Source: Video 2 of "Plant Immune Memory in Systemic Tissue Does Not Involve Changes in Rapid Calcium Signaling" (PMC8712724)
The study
The authors use a calcium reporter in Arabidopsis to ask whether calcium responses to the bacterial peptide flg22 depend on the plant's immune status and on the calcium-dependent protein kinase CPK5.

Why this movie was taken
It is an example of the local response in a line overexpressing CPK5 (CPK5#7xRGmT), to compare with the wild-type background. It shows a peel of the lower leaf epidermis from a 6-week-old plant, by confocal microscopy. Colour shows fluorescence of the R-GECO1 part of the R-GECO1-mTurquoise sensor, from blue (low calcium) to white (high). Single panel; images taken every 4 s; printed clock (mm:ss) runs 00:00 to 50:00. 200 nM flg22 is added at 10 min. Scale bar 100 µm.

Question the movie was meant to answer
Does calcium in these epidermal cells change after flg22, and if so when, where and in what pattern?

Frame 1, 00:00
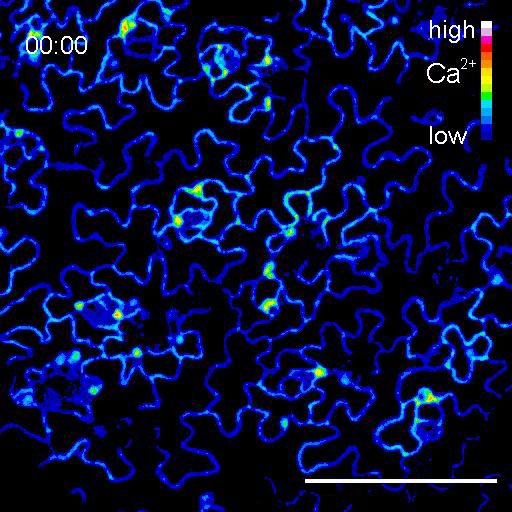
The jigsaw-shaped pavement cells and the paired guard cells of the stomata set among them form the lower leaf skin, a surface that bacteria meet early. A large vacuole fills each pavement cell and presses the cytosol into a thin layer against the wall, so the R-GECO1 signal traces lobed outlines around dark interiors.

In Arabidopsis generally, resting cells hold cytosolic calcium near 100 nM by pumping it into the wall space, vacuole and ER. The receptor FLS2, with its partner BAK1, binds flg22 and triggers opening of calcium channels. Calcium activates CPK5, which phosphorylates the oxidase RBOHD and promotes defence. This line is taken to carry extra CPK5, so the test is whether a primed tissue signals differently when flg22 arrives at 10 min.

At 00:00 the peptide is absent and the epidermis looks at rest: most pavement cells report low calcium, and no group of neighbours stands out as a spreading wave. Small brighter spots cluster beside stomata and at some cell junctions. They are probably nuclei or thicker pockets of cytoplasm holding more sensor, since this signal is not ratioed against mTurquoise; locally raised calcium, perhaps from peeling, remains possible. One frame cannot show whether any cell is already oscillating.

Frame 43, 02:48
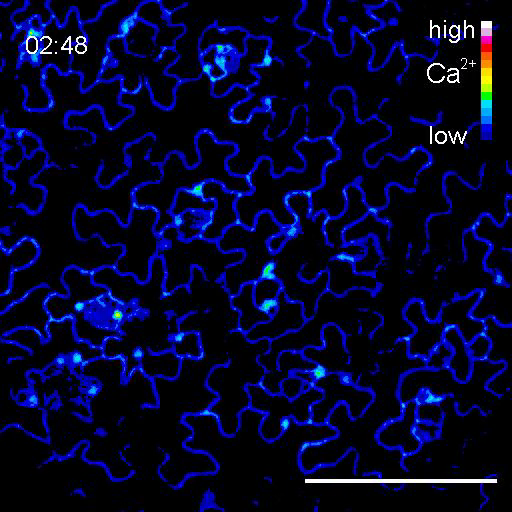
The epidermis is settling toward a lower calcium signal, still more than seven minutes before flg22. Pavement cells across the field dim together over nearly three minutes, with no moving front. The cells bordering some stomata started highest and fall most, mainly after the first minute.

Against this decline, one guard cell of a left-hand stoma fires a brief calcium transient: a patch inside it rises from about 02:08, peaks near 02:16 and is gone by 02:48, while the bordering pavement does not follow. Unstimulated guard cells can therefore release or admit calcium on their own here, so a single guard-cell spike is not by itself a sign of flg22.

The general fall is plausibly recovery from peeling, mounting or the onset of illumination: Ca²⁺-ATPases and vacuolar H⁺/Ca²⁺ exchangers would be clearing calcium from the cytosol. Bleaching of R-GECO1 could also contribute, since the signal is not ratioed.

The bright spots beside stomata stay in place while fading, which supports sensor-rich nuclei or cytoplasmic pockets. Extra CPK5 is therefore not visibly driving sustained or spreading calcium signals without the peptide, and 00:00 may overstate the resting level.

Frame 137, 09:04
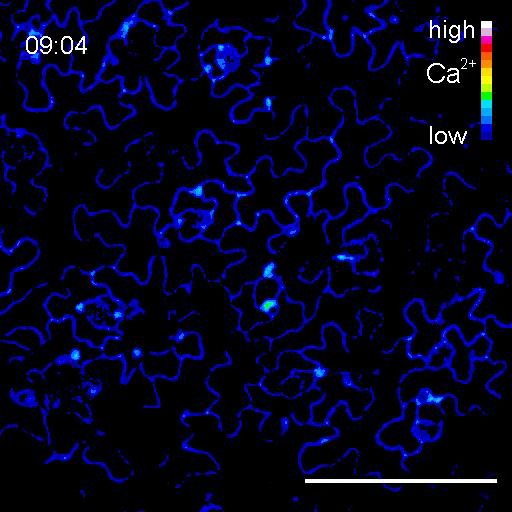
The epidermis reaches a low, nearly steady calcium level before flg22 arrives. Most of the remaining fall comes by about 06:00, after which pavement cells change little. That slowing fits calcium pumps returning the cytosol to rest after handling; steady R-GECO1 bleaching would have kept lowering the signal, although a rapidly bleaching fraction could look similar.

The clearest drop is at the left-hand stoma whose guard cell had just fired, where one bright spot and the adjoining interior and pavement-cell outline fall together within about a minute of 02:48. Bleaching alone would hardly be so local, so this was probably the end of a small, confined calcium rise.

Beside the central stoma, one spot brightens modestly by 08:00 and stays so at 09:04 while its neighbours do not. Local calcium or a nucleus shifting into focus could explain it. Nothing spreads from it, so extra CPK5 still produces no visible tissue-wide signalling without peptide.

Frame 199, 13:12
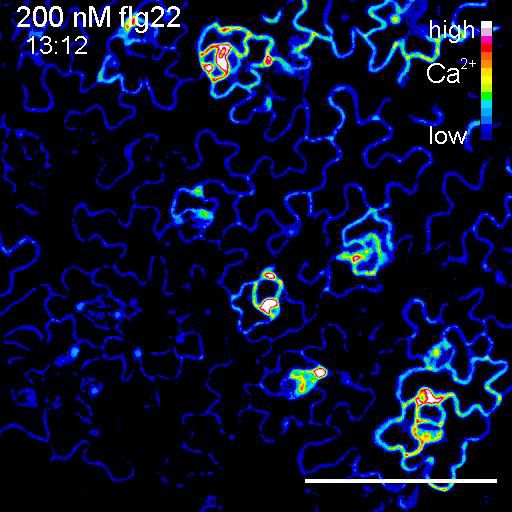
The epidermis now answers flg22, starting at separate stomatal complexes rather than as one tissue-wide wave. A faint brightening around the left-hand stoma at about 09:52–10:00 dies away and is not the start. Calcium stays low until about 12:00; the lower spot of the central complex, the one that had brightened near 08:30, rises first at 12:08. The lower-right complex follows at 12:16, top centre at 12:40, and several more have joined by 13:12.

The cells that lead are often small epidermal cells beside a stoma rather than guard cells. At lower right, a small flanking cell rises at 12:16 and the body below it at 12:40, reaching the top of the scale by 12:48; bordering pavement then rises more weakly. At top centre, the small cell beside the stoma is at the top by 12:48, the guard cell next to it by 13:12, while the far guard cell stays low.

This order suggests outward spread, perhaps through cell connections or RBOHD-derived ROS, although neighbours could simply detect peptide later. The lag of two minutes probably combines peptide diffusion with FLS2–BAK1 signalling to calcium channels. Cells at lower left remain low, so access or sensitivity is uneven. Extra CPK5 may help propagation, but this movie alone cannot show that.

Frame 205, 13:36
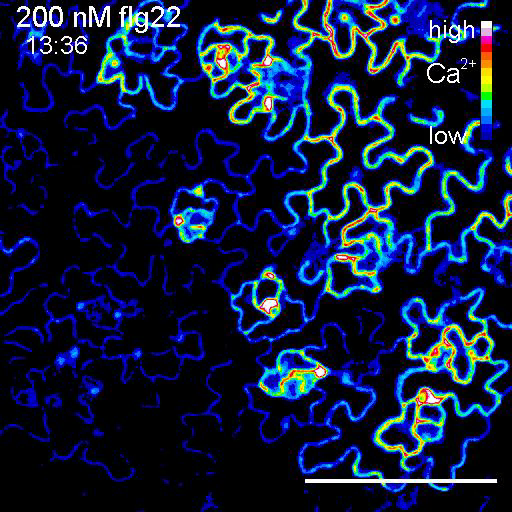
The calcium response now recruits large pavement cells between the stomatal complexes, while a few early responders already start to come down. In the upper right, a long stretch of pavement-cell outline goes from near rest at 13:12 to high by 13:28. At 13:20 it is brightest at two separate places, its upper lobe and the junction beside a stomatal complex, and the stretch between them fills in afterwards. That order suggests calcium release spreading along the cytosol from more than one entry point, rather than a single front. Staggered local flg22 detection could look similar, and each outline is shared by two cells, so the responding side is uncertain.

The weak pavement response noted earlier was therefore only its early phase. Calcium drops in parts of the top-centre and lower-right stomatal complexes while cells beside them stay high or rise, so pumps are probably overtaking influx there. The lower left stays low, so neither spread nor direct detection has yet produced a response there.

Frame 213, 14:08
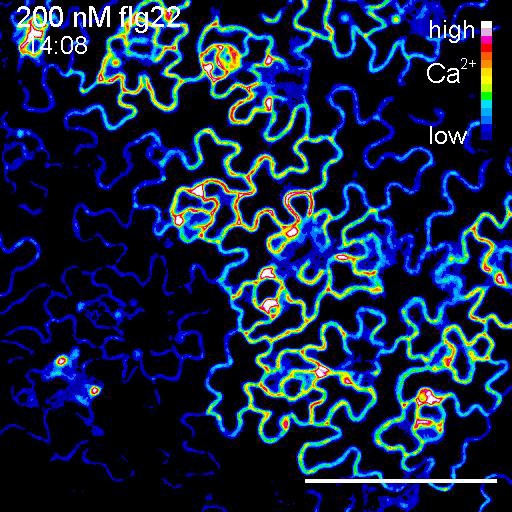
The flg22 response is moving into new cells while earlier ones recover, so neighbouring cells are in different phases. In the upper right, the pavement-cell outline that was at rest at 13:12 and high by 13:28 is already fading at 13:52 and nearly at rest by 14:08. The large pavement rise there thus lasts under a minute, presumably because channels close and Ca²⁺-ATPases and vacuolar exchangers clear the cytosol.

In the centre, a pavement lobe beside a bright spot peaks first, at 13:52; the outline running left from it fills by 14:08, reaching a stomatal complex that was already active. This ordering supports spread within a cell, though graded peptide arrival remains possible.

Many stomatal-side spots stay at the top of the scale while nearby pavement falls, suggesting longer elevation there, though sensor-rich cytoplasm or saturation could exaggerate it. At lower left, two such spots at one complex now rise in turn, so this region is late rather than wholly unresponsive.

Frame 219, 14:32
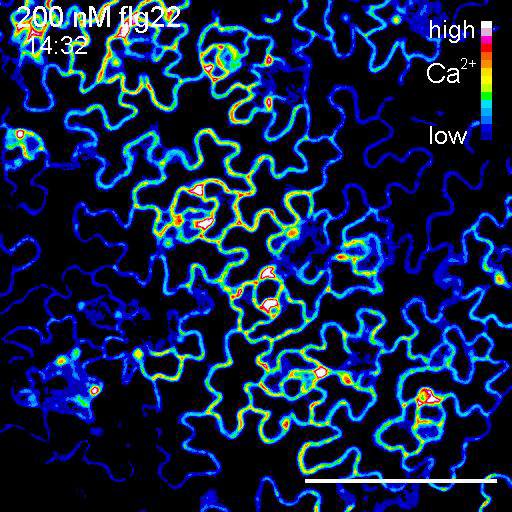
The calcium response is moving into the lower-left and left-hand epidermis while cells on the right recover, so the active zone shifts rather than simply growing. One late pavement outline fills leftward from the already active centre between 14:16 and 14:32, covering roughly 20 µm at about 1 µm/s. A stretch lower down, from beside a bright spot, rises over the same seconds while the wall between them stays dimmer. This again suggests separate entry points, by signal from neighbours or by local flg22 detection.

The stoma at the left edge goes from near rest to a top-of-scale spot by 14:24, with no strong link to active tissue, which favours independent peptide detection there.

In the centre-left complex, one flanking spot falls as another reaches the top. Of the late lower-left pair, one is already dropping, so not every stomatal-side spot is sustained. Neighbouring cells evidently time influx and clearance separately. The stoma just above that pair remains low.

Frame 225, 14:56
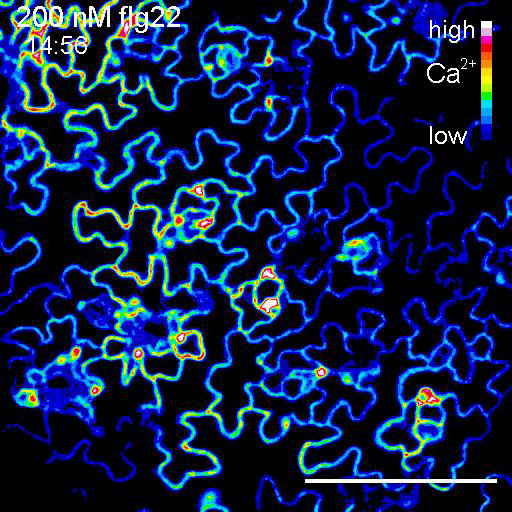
The calcium response reaches much of the remaining quiet tissue on the left, while pavement cells in the centre and on the right mostly clear theirs. Beside the centre-left complex, a lobed pavement outline climbs from near rest to high in 24 s. At 14:40 it is already rising along most of its length, so influx may open along much of the membrane, or spread faster than this sampling resolves.

The stoma that was still low at 14:32 was only late. Its side facing these active cells brightens by 14:48 and strongly by 14:56, after the adjoining pavement had begun to rise, while its far side stays low. That order fits a signal arriving from neighbours, although delayed peptide access remains possible.

At the left edge, the stomatal spot falls as bordering outlines rise, consistent with outward spread, but nearby upper-left pavement is rising too, so the source is uncertain. Two central stomatal-side spots remain at the top of the scale while surrounding pavement fades, so longer elevation there, or saturation, persists.

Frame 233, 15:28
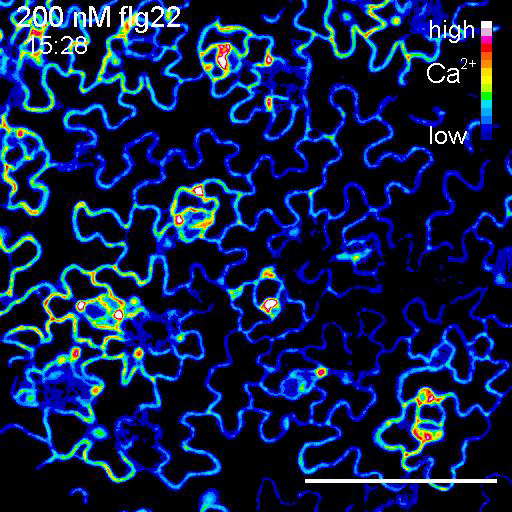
Calcium signalling is now doing two things: reaching the last quiet cells at lower left and rising again in tissue that had already responded. At the late left-hand stoma, the side facing active pavement rose first. By 15:12 the far-side spot is also near the top of the scale, and by 15:28 the pavement beyond it is high. This order strengthens the case for cell-to-cell spread, though delayed peptide arrival could still mimic it. The lowest-left pavement cell also climbs, having been near rest at 14:56.

At top centre, one guard cell goes from moderate to top-of-scale in about 30 s while its partner stays low. The same guard cell had peaked near 13:12 and then partly cleared, so this is a second transient in one cell, with influx restarting after clearance. The lower part of the lower-right complex, low since about 13:30, also rises again. Top-right pavement joins.

Elsewhere clearance dominates: a lobe ringed by high calcium empties within 32 s. The upper central stomatal-side spot finally falls, so its elevation was prolonged but not permanent.

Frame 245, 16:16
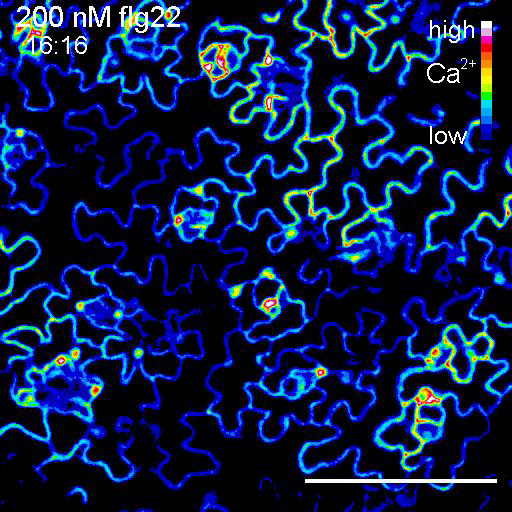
The epidermis on the right now mounts a second calcium rise while the left clears its late first one, so the tissue is cycling rather than responding once. Upper-right pavement was near rest at 14:08, having peaked around 13:28. It climbs again from about 15:36 and is high by 16:00, roughly two and a half minutes after its first peak. The earlier suggestion of repeated transients therefore gains support.

The rise starts along several upper and far-right outlines almost together. It reaches those beside the right-hand stomatal complex only by 16:08–16:16, when the upper lobes are already fading. That complex brightened modestly by 15:44, before its neighbours, so a local source there is possible beside spread from above. With flg22 still present, repeated influx and pumping could give this rhythm, perhaps gated by channel or receptor recovery.

At lower right, small pavement cells above the stoma rise as the stoma's lower side falls. On the left, most complexes decline together with their pavement. One lower-left stomatal-side spot instead fires again: it had dropped to about half by 15:40 and is back near the top of the scale at 16:08, two minutes after its first peak and with no matching rise in the pavement beside it, so single cells already cycle there ahead of the tissue.

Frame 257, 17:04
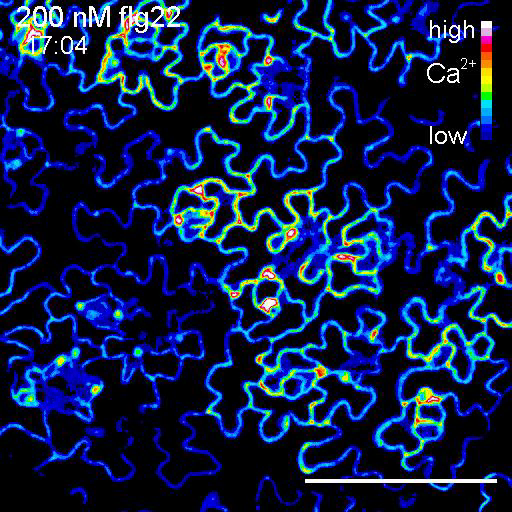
The second calcium rise now passes from the upper right into the central epidermis, roughly repeating the right-to-left order of the first response. Upper-right pavement is clearing as the pavement cell below the right-hand stomatal complex goes from near rest to high. Its lobes nearest the complex climb by 16:40, and its far outline follows between 16:48 and 17:04. The front covers roughly 40 µm in about 40 s, again near 1 µm/s, a pace compatible with calcium or ROS relay. Cells sharing similar recovery times since their first peak could produce the same order without relay.

The centre-left and lower-centre complexes rise with their neighbours over the same interval, and a complex at top left starts by about 16:48, too distant to be an obvious continuation. One lower-centre stomatal-side spot falls until about 16:40, then climbs again, so influx can restart before clearance is complete. At lower left the spot that refired alone is clearing along with its surroundings, and no second rise has appeared yet in the pavement there.

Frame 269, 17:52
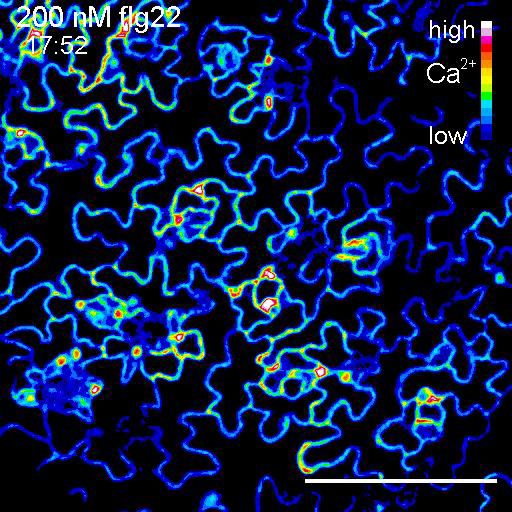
The second calcium rise now reaches the left and lower-left epidermis, the last regions to respond the first time, while the right and top-centre guard cells clear theirs. At the late left-hand stoma, one guard cell leads: a patch inside it climbs from about 17:04 to 17:36, before the bordering pavement brightens much. By 17:52 that patch is falling while the second guard cell and the two flanking spots are still climbing. The guard cell therefore seems to start on its own, but it does not clearly drive what follows, because pavement on the side facing the active tissue rises at about 17:36–17:44, slightly ahead of the flanking spots. A front arriving from the already active centre explains that order at least as well.

The flanking spots are rising about two and a half minutes after their first peak, close to the upper-right pavement's interval, which fits cell-intrinsic recovery of channels or FLS2 signalling. Coupling is not excluded. The upper-left pavement rises before the left-edge stoma, which jumps only at 17:44–17:52, nearly three and a half minutes after its first peak, so intervals differ between cells. The large pavement cell between these complexes rises only slowly and partially, while two central stomatal-side spots stay at the top.

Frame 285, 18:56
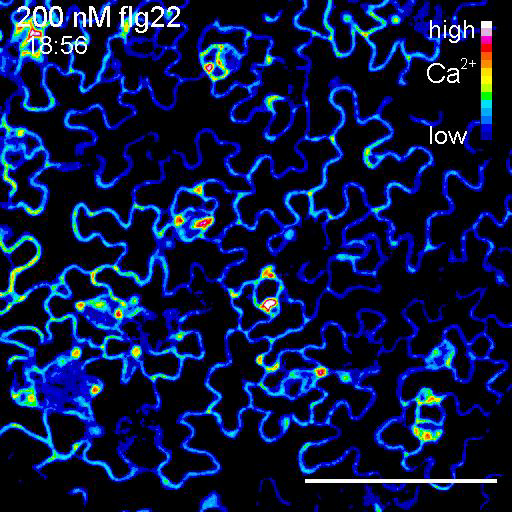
The epidermis now starts a third rise in the upper right while its second reaches the lowest-left pavement, so repeated cycles overlap across the tissue. Upper-right pavement, low at 17:52, is climbing by 18:40 after peaks near 13:28 and 16:00. That spacing fits renewed influx after channels or receptors recover with flg22 still present. So far the rise is modest, on several outlines with no clear front.

The top-centre stoma shows neighbouring cells firing in turn. Its right guard cell rises by 18:08 and peaks near 18:16; the small cell on the other side of the stoma reaches the top by 18:32 and is still high at 18:40, when the right guard cell has nearly cleared. At the centre-left stoma, a patch probably within one guard cell jumps within 16 s at 18:56 while nearby pavement stays low, favouring local initiation. At lower right, the stoma's lower side rises as its upper side eases, so cells within a complex keep separate timing.

At the late left-hand stoma, the second guard cell, both flanking spots and the pavement above peak together near 18:16, well after the first guard cell had cleared. Their common timing fits a rise sweeping the whole neighbourhood better than outward spread from the stoma. The upper central stomatal-side spot is finally falling.

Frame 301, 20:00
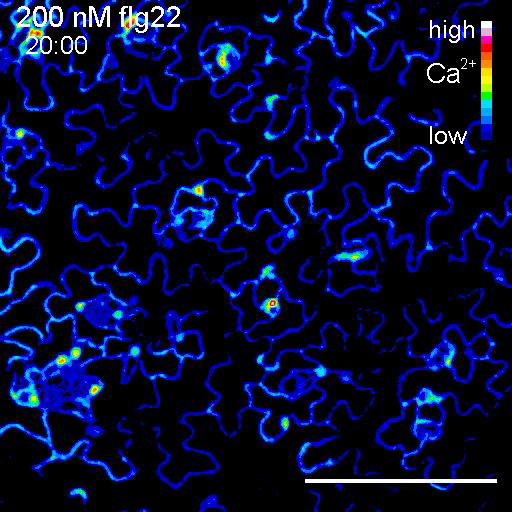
The pavement cells now clear calcium almost everywhere, and the third rise in the upper right fades without matching the first two. It peaks modestly around 19:00–19:12, with one lobe briefly brighter, and is low again by 20:00. Successive peaks shrinking there could mean that channels or FLS2 signalling are desensitising, or that cells have drifted out of step. Bleaching is an unlikely cause, because the resting outlines have not sunk below their level before the peptide.

Activity persists mainly at stomatal complexes, each cell on its own timing. The right-hand complex climbs between 19:28 and 19:44 while its bordering pavement stays low, favouring a local start without spread. At top centre, the left guard cell now fires alone: it rises as the small flanking cell beside it clears, is near the top of the scale at about 19:28, and falls after 19:44, completing a sequence of separate transients within one complex. The centre-left patch likewise clears within about a minute. At lower left, a second spot rises beside one already bright, and a lower-centre spot brightens by 20:00. The persistent central spot shrinks to a small high core, suggesting slow clearance rather than saturation alone.

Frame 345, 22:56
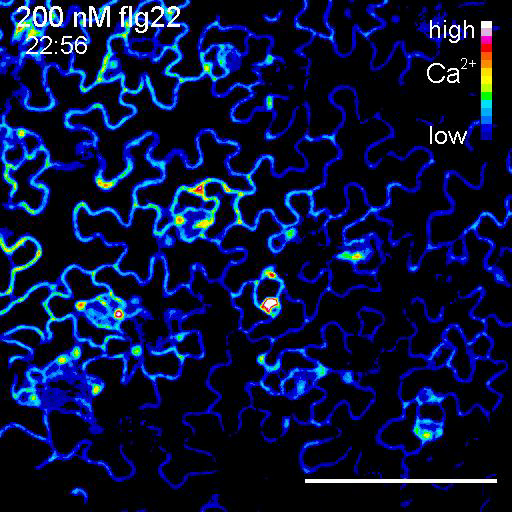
The left half of the epidermis now mounts a third rise while the right stays near rest, so right-hand pavement no longer leads each cycle. Upper-left pavement starts by about 21:28, as does a small group right of the centre-left complex. Outlines farther left follow mainly between 22:24 and 22:56.

The centre-left complex rises first: an inner patch is high by 21:04, well over a minute before most bordering pavement. That order fits stomatal initiation with outward spread. The late left-hand stoma is less telling. One guard cell jumps between 21:52 and 22:24, then eases as one flanking spot reaches the top, but pavement just below the complex and toward the centre is already rising over the same seconds, so the guard cell does not clearly lead. Separate timers remain possible for both.

That guard cell's return takes nearly five minutes, and its flanking spots take about as long, against about three between their first two peaks, so channels or FLS2 signalling probably recover more slowly. This strong rise argues against bleaching as the main cause of the weak third peak in the upper right. The persistent central spot clears to moderate levels by 20:32, then refires by 22:24, showing renewed influx.

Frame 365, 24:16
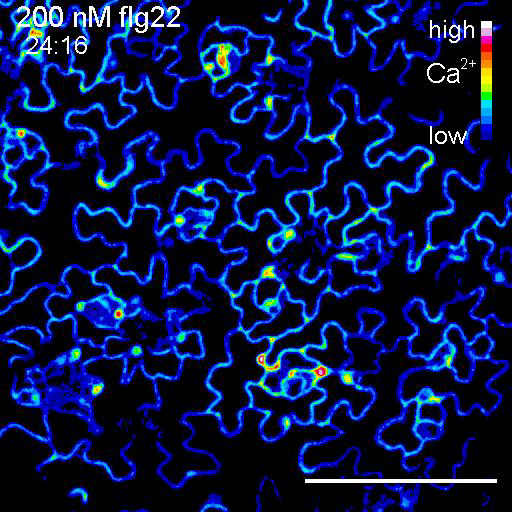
The right and lower-centre epidermis now mount a new calcium rise while the left clears its third, so the tissue's order has reversed: the right, first in the early cycles, follows the left. Upper-right and right-hand pavement climbs from about 23:36 and stays moderately high at 24:16. After peaks near 13:28, 16:00 and 19:00, the gap has grown to about five minutes, again suggesting slower recovery of channels or FLS2 signalling. This renewed rise argues that the weak third peak was not steady desensitisation toward silence.

At the lower-centre complex, two flanking spots rise from 23:12 and reach the top by about 24:00; bordering pavement brightens mainly after 23:36, consistent with outward spread. The right-hand pavement starts at a distance meanwhile, so this complex is not the sole source. The right-hand complex's inner patch falls before its neighbours rise, and the persistent central spot clears within about a minute while the surrounding pavement brightens, so neighbours keep opposite phases.

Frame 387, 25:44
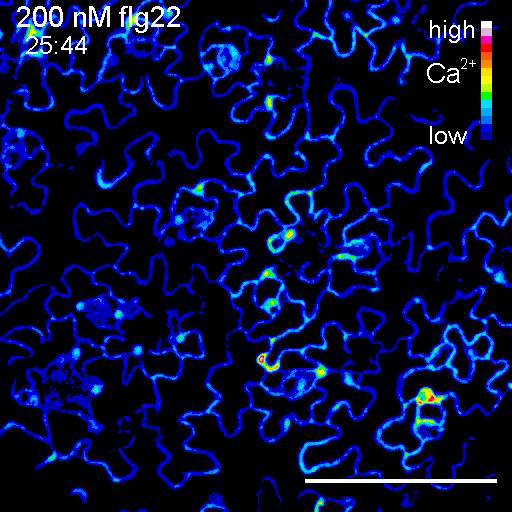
The fourth rise on the right now peaks and clears, the left returns close to rest, and activity narrows to a few stomatal complexes. Upper-right and right-hand pavement is strongest around 24:32–24:48 and mostly low by 25:44, so this rise still ends within a few minutes.

At the centre-left complex, an inner patch, probably within one guard cell, jumps to near the top by 24:48 and is almost cleared by 25:28, yet bordering pavement keeps falling. A similar patch preceded pavement activity at 21:04, so my case for stomatal initiation with outward spread weakens: a guard-cell transient is not sufficient. The pavement, having just fired, may instead be refractory, with channels or FLS2 signalling not yet recovered.

The lower-right complex climbs from 24:32, its upper flank nearing the top by 25:20, while pavement around and above it brightens modestly; limited spread or shared timing would fit. At lower centre, one flanking spot clears as its partner stays at the top, so even paired cells recover separately.

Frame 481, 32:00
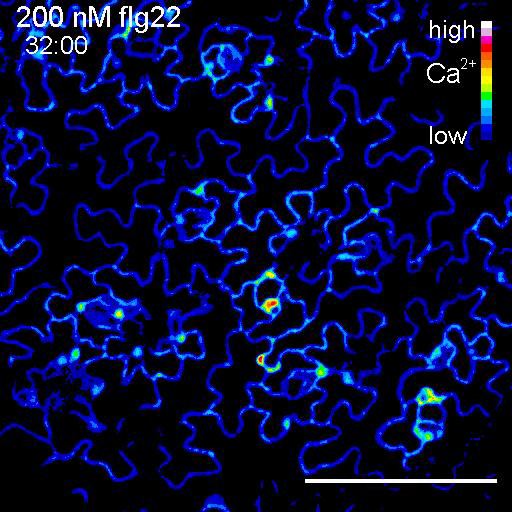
The epidermis keeps cycling, but pavement rises are now weaker and farther apart. After near quiet at 26:48, the left mounts a fourth rise: outlines at the left edge are up by 28:48, those farther in by 29:52, and most are low again by 32:00. Its peak comes about six and a half minutes after the third. The right then mounts a weak fifth rise, with upper-right pavement, the cells above the lower-right stoma and the lower-centre outlines peaking near 31:00, also about six and a half minutes after their previous peak. The left again leads the right, now by about a minute. Slower recovery of channels or FLS2 signalling, or partial desensitisation, would explain the long, shallow cycles; bleaching could shrink peaks but not space them out.

The centre-left inner patch refires by 28:48, about four minutes after its last transient. Pavement at the left edge is already rising then, and the late left-hand stoma's interior stays low throughout, so guard-cell firing is not needed to start a pavement rise.

Stomatal complexes keep faster time. The top-centre guard cell fires at 27:44 and again at about 30:32, the lower spot of the central complex is high from 28:48, and lower centre and lower right rise again by 30:56.

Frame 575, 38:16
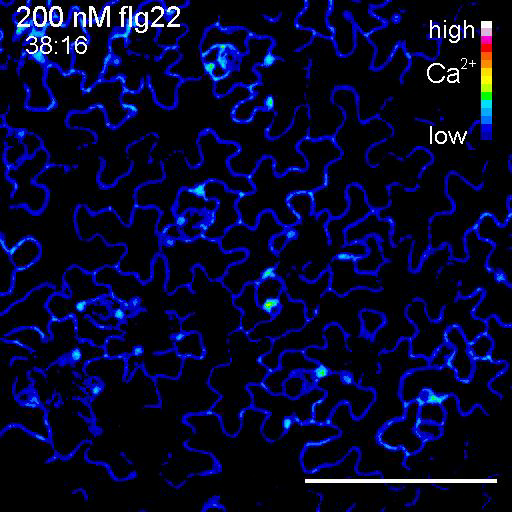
The flg22 response has shrunk to isolated transients in single cells and stomatal complexes, and no strong rise now sweeps the pavement. Most pavement outlines stay close to rest, with faint brightenings around 34–36 min. At the left edge, where the fourth rise began about 28:48, one lobe climbs again by 35:12 and fades by 38:16, yet cells farther in barely follow. The roughly six-minute return resembles the last left-hand interval, so this cell's timing persists while recruitment of neighbours fails. Desensitised FLS2 signalling or weaker ROS or calcium relay could explain that; bleaching is unlikely to, because quiet outlines have not fallen below their level before the peptide.

Stomatal complexes still refire separately: the lower-right upper flank by 34:08, top left at 36:16, a lower-centre spot at 37:12. The top-centre guard cell fires at about 33:28 and 36:24, holding an interval of just under three minutes since 27:44 while its peaks shrink, so guard-cell recovery has not slowed as the pavement's has. The central spot clears by 34:08, flickers weakly at 36:16 about three and a half minutes after its last peak, and is climbing again at 38:16. One spot at the late left-hand stoma peaks at 33:04 without lifting its bordering pavement, again showing that local firing is not sufficient for spread.

